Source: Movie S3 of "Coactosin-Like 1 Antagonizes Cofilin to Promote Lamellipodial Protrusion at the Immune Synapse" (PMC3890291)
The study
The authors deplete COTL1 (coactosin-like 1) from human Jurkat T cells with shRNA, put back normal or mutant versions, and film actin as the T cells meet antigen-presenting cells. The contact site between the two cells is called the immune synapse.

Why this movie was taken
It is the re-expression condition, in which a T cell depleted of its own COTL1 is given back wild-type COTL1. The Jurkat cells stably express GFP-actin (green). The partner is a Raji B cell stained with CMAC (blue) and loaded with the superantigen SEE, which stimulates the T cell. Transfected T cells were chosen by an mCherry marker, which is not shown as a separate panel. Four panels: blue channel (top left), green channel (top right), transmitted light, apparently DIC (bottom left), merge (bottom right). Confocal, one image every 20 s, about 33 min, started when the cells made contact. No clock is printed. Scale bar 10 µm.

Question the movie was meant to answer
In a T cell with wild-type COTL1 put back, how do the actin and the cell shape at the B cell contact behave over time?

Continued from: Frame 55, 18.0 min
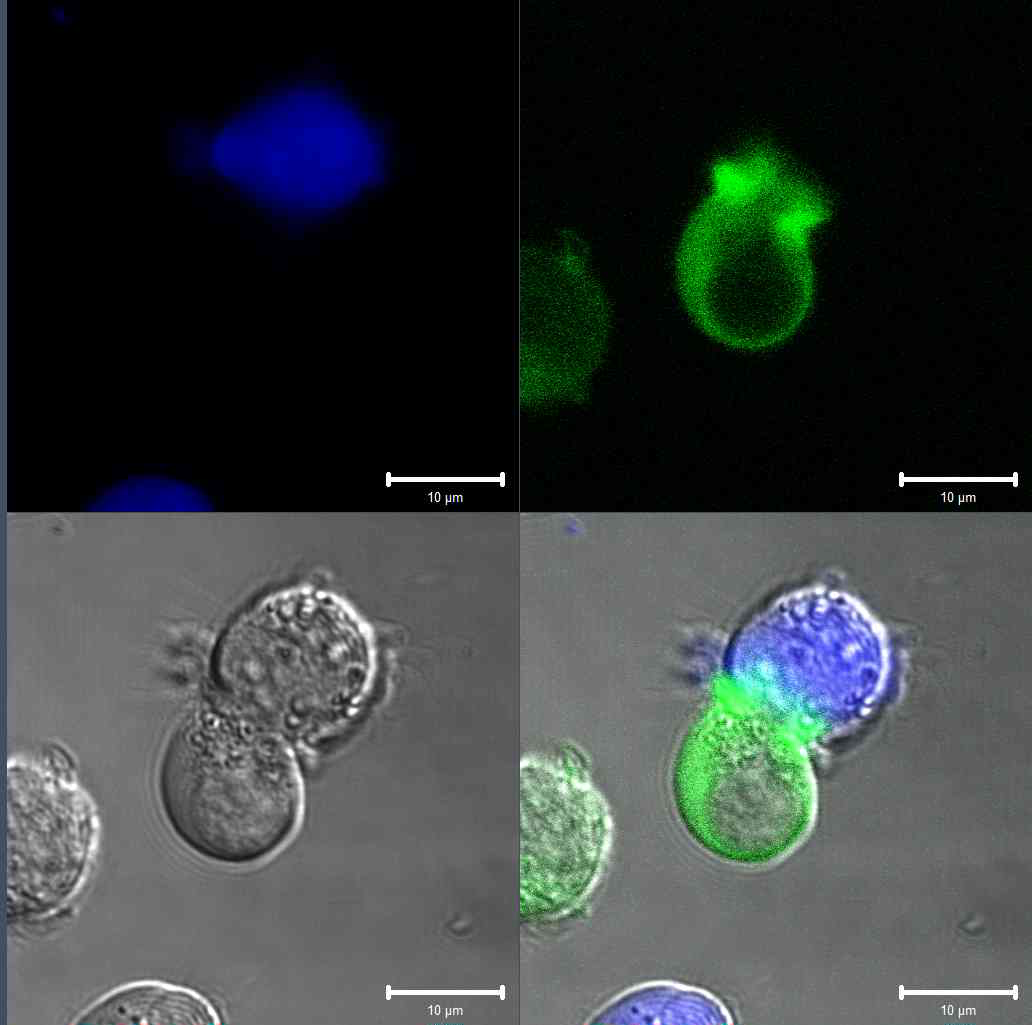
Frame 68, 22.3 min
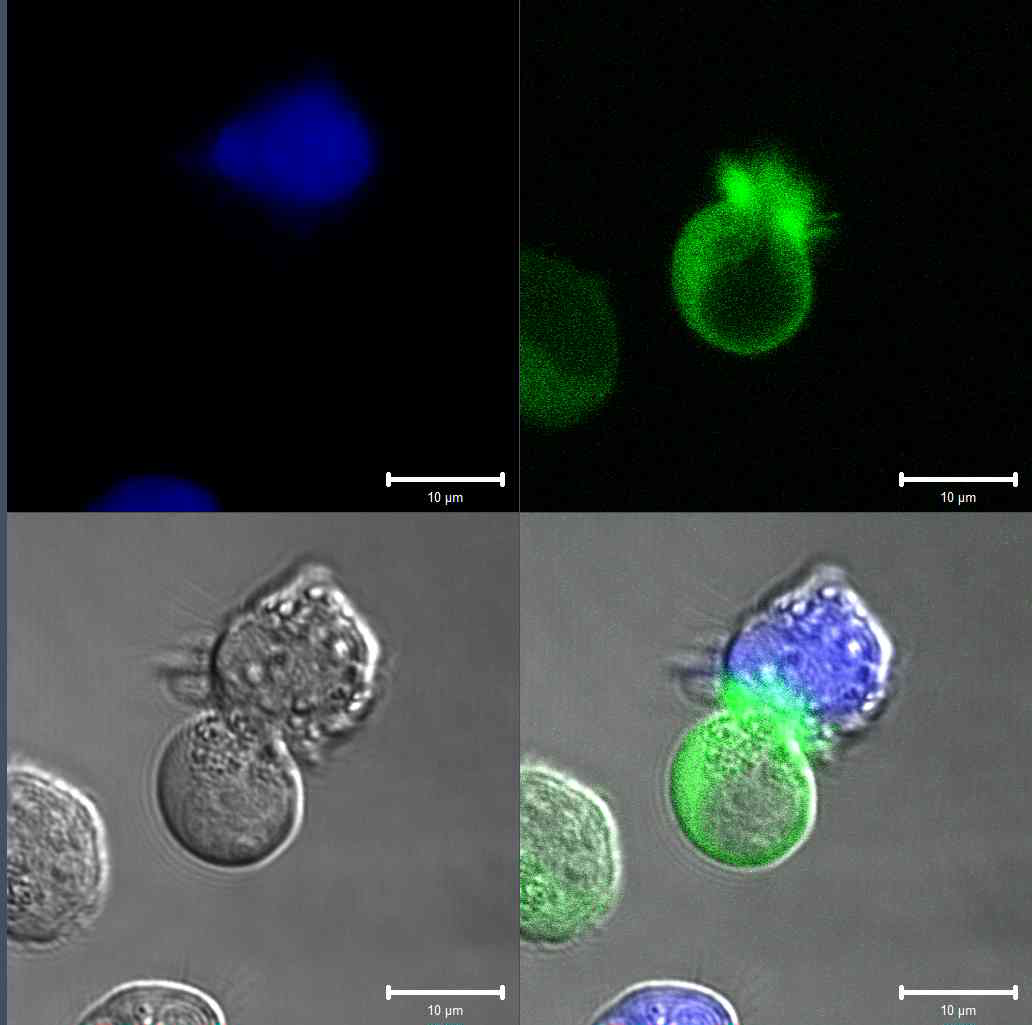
The T cell is tightening its synapse into a narrow, actin-rich neck rather than spreading again. The two GFP-actin foci approach from about 6.5 to 5 µm apart, mainly because the first-ruffle edge, beneath the B cell's tapered end, moves inward by about 1 µm. It pushes out a brief point at 19.3 min, then keeps drawing in. The focus nearer the nucleus shifts only about 0.3 µm, although its wedge shortens. Behind them the body becomes almost spherical, consistent with actomyosin-driven cortical tension outweighing Arp2/3-driven spreading.

The edge nearer the nucleus bears a fine, actin-containing spike from about 20.3 min and two by 22.3 min. They could be retraction fibres left as the wedge shortened or new filopodia; because they appear and lengthen while this edge hardly moves, filopodia are at least as likely. Ragged GFP-actin still joins the foci over the B cell, and vesicles remain beneath them, so contraction has not ended polarised contact. The B cell, no longer round, develops a pointed apex away from the T cell. The unattached cell becomes smoother and stays dim.

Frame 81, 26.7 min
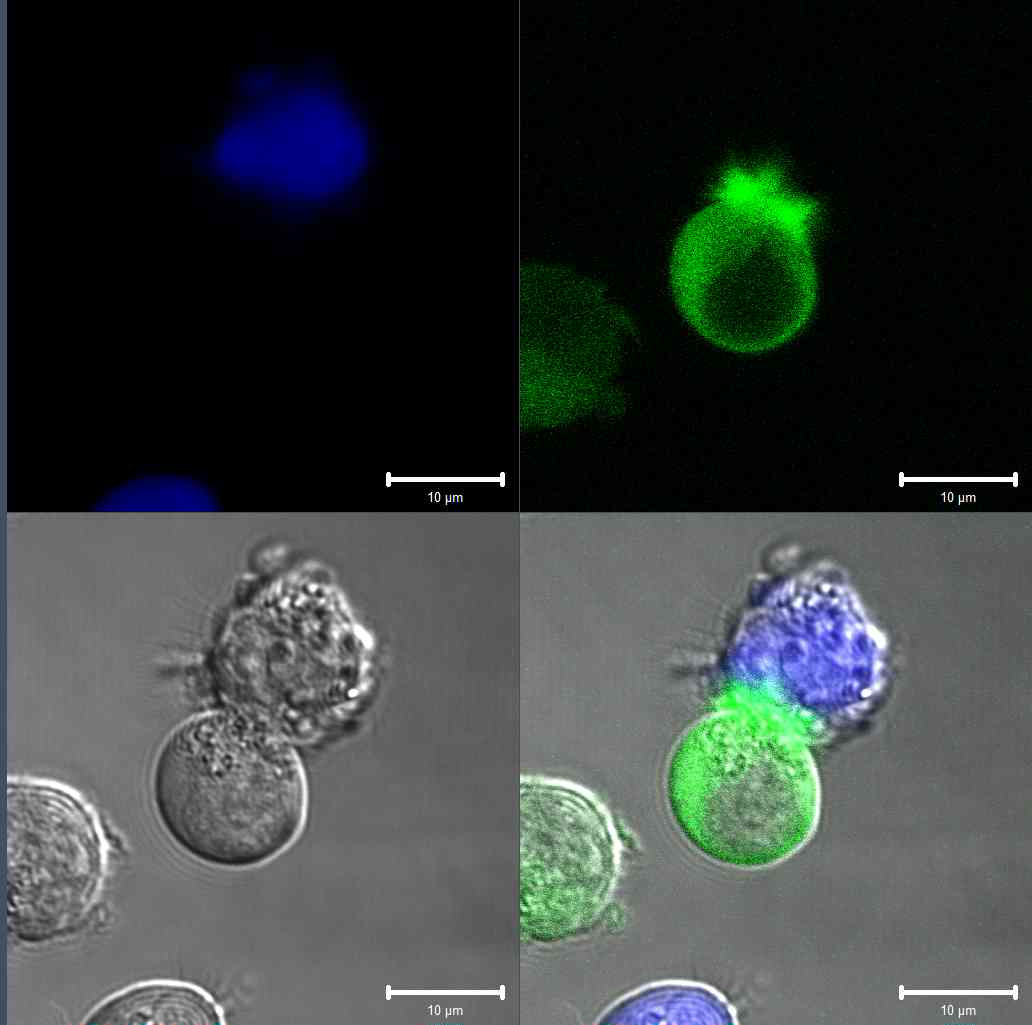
The T cell has largely stopped contracting its synapse and is holding a short, actin-rich neck on the B cell. The two GFP-actin foci stay about 5 µm apart until 25.7 min and are about 4.5 µm apart by 26.7 min, while the actin joining them becomes steadily more continuous. The fine spikes at the edge nearer the nucleus persist to about 26 min before shrinking to a blunt stub. Filopodia and retraction fibres can both end this way, so the loss does not tell which they were. The nearly spherical body suggests cortical tension and edge assembly are now roughly balanced. Vesicles stay beneath the contact and the nucleus distal, so the cell remains polarised.

The B cell pushes out a rounded, CMAC-containing bulge beside its apex at 24.3 min, within about one 20 s interval, and its pointed end blunts. This is probably a bleb, where pressure lifts membrane from the cortex; whether contact or imaging stress caused it is unclear. The unattached cell sends out short-lived protrusions at changing sites while its GFP-actin stays dim, again separating ordinary ruffling from sustained synaptic enrichment.

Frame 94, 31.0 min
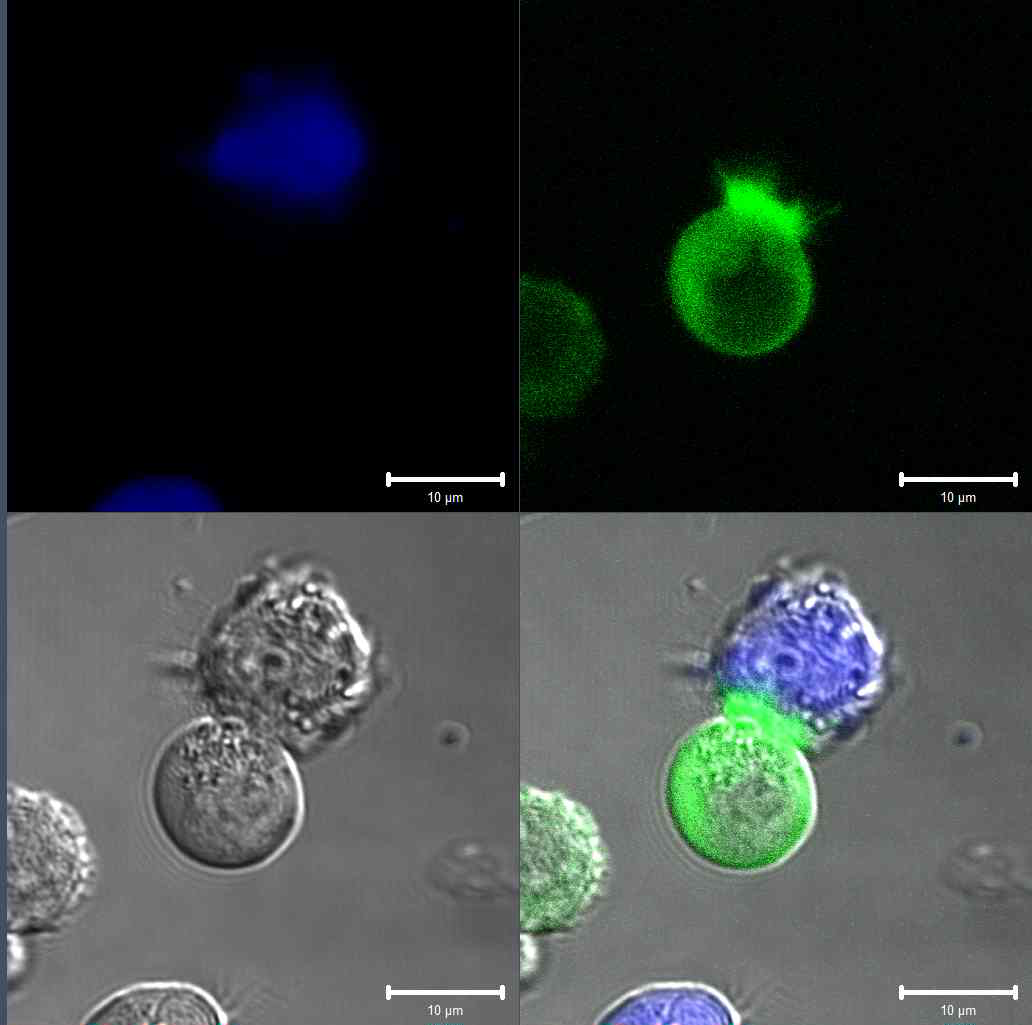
The T cell is keeping its contracted synapse and consolidating the actin inside it. The two GFP-actin foci, still distinct at 26.7 min, run together by about 28 min, and from about 29.7 min the outline is one dense bar roughly 8 µm long, while the body stays almost spherical. Filaments carried inward from both edges may now overlap where the contact is small, or a peripheral ring may have tilted edge-on. Either way, strong actin enrichment outlasts broad spreading by many minutes.

Assembly has probably not stopped: the edge nearer the nucleus draws out a point at 28.7 min that thins into a fine spike by 31.0 min, and the other edge bears one too. The neck is not obviously withdrawing, so growing filopodia are plausible, though retraction fibres are not excluded. Vesicles remain beneath the contact, with the nucleus behind them.

The B cell's bulge shrinks but does not vanish; a small CMAC-containing knob is still there at 31.0 min, so a bleb, if that is what it is, has been only partly drawn back. The unattached cell withdraws its protrusions by 28.0 min and rounds up, still dim.

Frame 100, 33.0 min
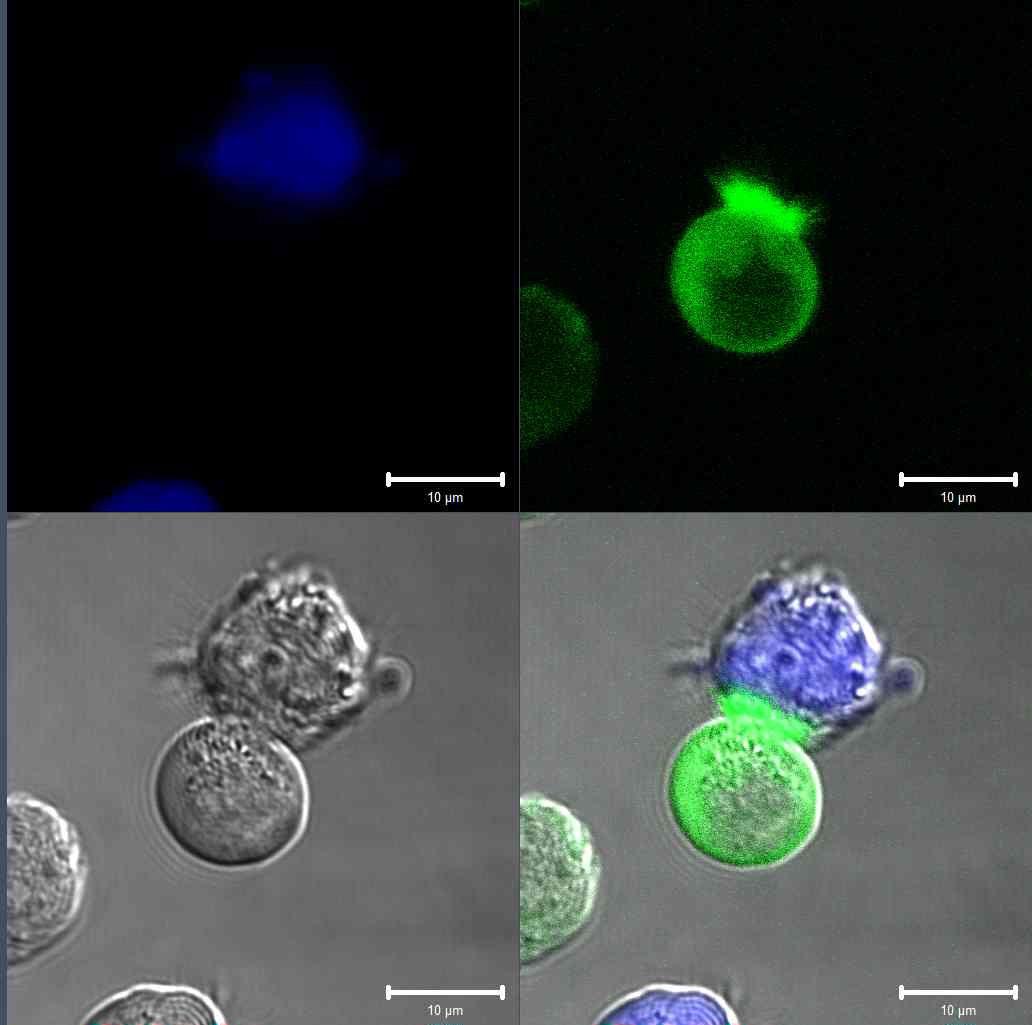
The T cell ends the movie still gripping the B cell through a contracted but actin-dense synapse. Its GFP-actin bar remains about 7–8 µm long, and its body stays spherical, with vesicles beneath the contact and the nucleus behind them. The fine spike at the edge nearer the nucleus shortens to a frayed stub by about 32.3 min, so small projections still turn over; whether it was a filopodium or a retraction fibre remains unresolved.

The B cell gains a small round, weakly CMAC-positive body on its flank at 31.3 min, and it stays there. A similar body was floating several micrometres away at 31.0 min and is then gone from that spot, so this is probably a captured cell fragment rather than a new bleb. The unattached cell remains dim.

Overall, this T cell with wild-type COTL1 restored spreads broadly, ruffles, then contracts, yet keeps synaptic actin for 33 min. Persistence alone cannot be credited to COTL1, because a COTL1-depleted cell filmed the same way also keeps a synaptic actin band for 33 min. That band is smooth and narrower, about 9 µm at first, so the broad, ragged protrusions are the better candidate for what COTL1 restores.

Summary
The Raji B cell presents SEE to the T cell's receptors. In T cells generally, this drives Arp2/3 actin assembly at the contact, while cofilin and myosin remove and contract it. Here the T cell began with one ragged, actin-rich ruffle (0 min), then spread from both edges to about 17–18 µm by 1.3–1.7 min. Loosely attached sheets were lost and replaced within a minute or so, while the front stayed near 17 µm at 4.3 min. From about 7 min GFP-actin filled in between the edges, then thinned there by 13.7 min. Vesicles lay on the first-ruffle flank within the first few minutes, were beneath the contact by 9.3 min and stayed there, with the nucleus distal. The synapse narrowed to about 11 µm by 18 min and to a neck with two foci about 5 µm apart by 22.3 min, as the body rounded up. The foci ran together by about 28 min into a dense bar, about 8 µm long, which lasted to 33 min. Assembly, disassembly and probably contraction thus shifted in balance without ending the polarised contact. The 1.4-fold rise in all GFP-actin at 4.7 min is a change of imaging settings, not biology.

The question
The movie partly answers the question. It clearly shows how one wild-type COTL1-restored T cell behaves: lopsided protrusion (0 min), a broad two-edged front (1.3–4.3 min), continuing edge turnover and partial central thinning (13.7 min), contraction with a rounded body (22.3 min), and retained synaptic actin (33.0 min). Broad spreading is therefore transient here, whereas actin enrichment lasts at least 33 min. By itself it cannot show that COTL1 causes either, and mCherry is not displayed. The companion movies, one cell each, help. A vector control also sends out broad, ragged protrusions, spans about 17 µm and later contracts. A COTL1-depleted cell makes a smooth band of about 9 µm that shrinks to about 5 µm but is still present at 33 min. A cell given the actin-binding mutant (ABM) gathers only a small focus. Broad protrusion, rather than actin persistence, thus tracks with working COTL1, but more cells are needed. A single confocal plane also leaves ring, band and contact tilt unresolved.

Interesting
1. The T cell's non-synaptic GFP-actin brightens by about 40% between 4.7 and 33 min, at constant settings, while its total signal hardly changes and the synaptic share roughly halves. Contraction may return synaptic actin to the cytoplasm, or more cytoplasm may have entered the focal plane. Confidence is moderate that the signal redistributes, low about why. Z-stacks with a volume marker and a filament-specific probe would separate these.

2. The B cell's CMAC-filled cross-section falls from about 170 to 90 µm², and it becomes angular and rough, with a bulge that appears at 24.3 min and shrinks to a small knob still there at 33 min. B cells in the companion movies shrink much less. T cell pulling, cytoskeletal signalling in the B cell, early injury or partly leaving the focal plane could explain this. The shape change is certain, the cause is not; CMAC intensity is unreliable because its settings changed several times before 5 min and it then probably bleached. Annexin V, a caspase reporter and B cells without SEE would test it.

3. Vesicles gather on the first-ruffle flank from about 1.3 min, shift toward the synapse from about 7 min and stay there as the contact shrinks. In cytotoxic T cells granules reach the synapse about 6 min after contact (PMC4448150), a similar pace. Organelle polarity may therefore need a sustained contact but not broad spreading. I am fairly sure of the arrangement, less of its independence. Labelled centrosomes and lysosomes, with Arp2/3 inhibited after spreading, would test it.

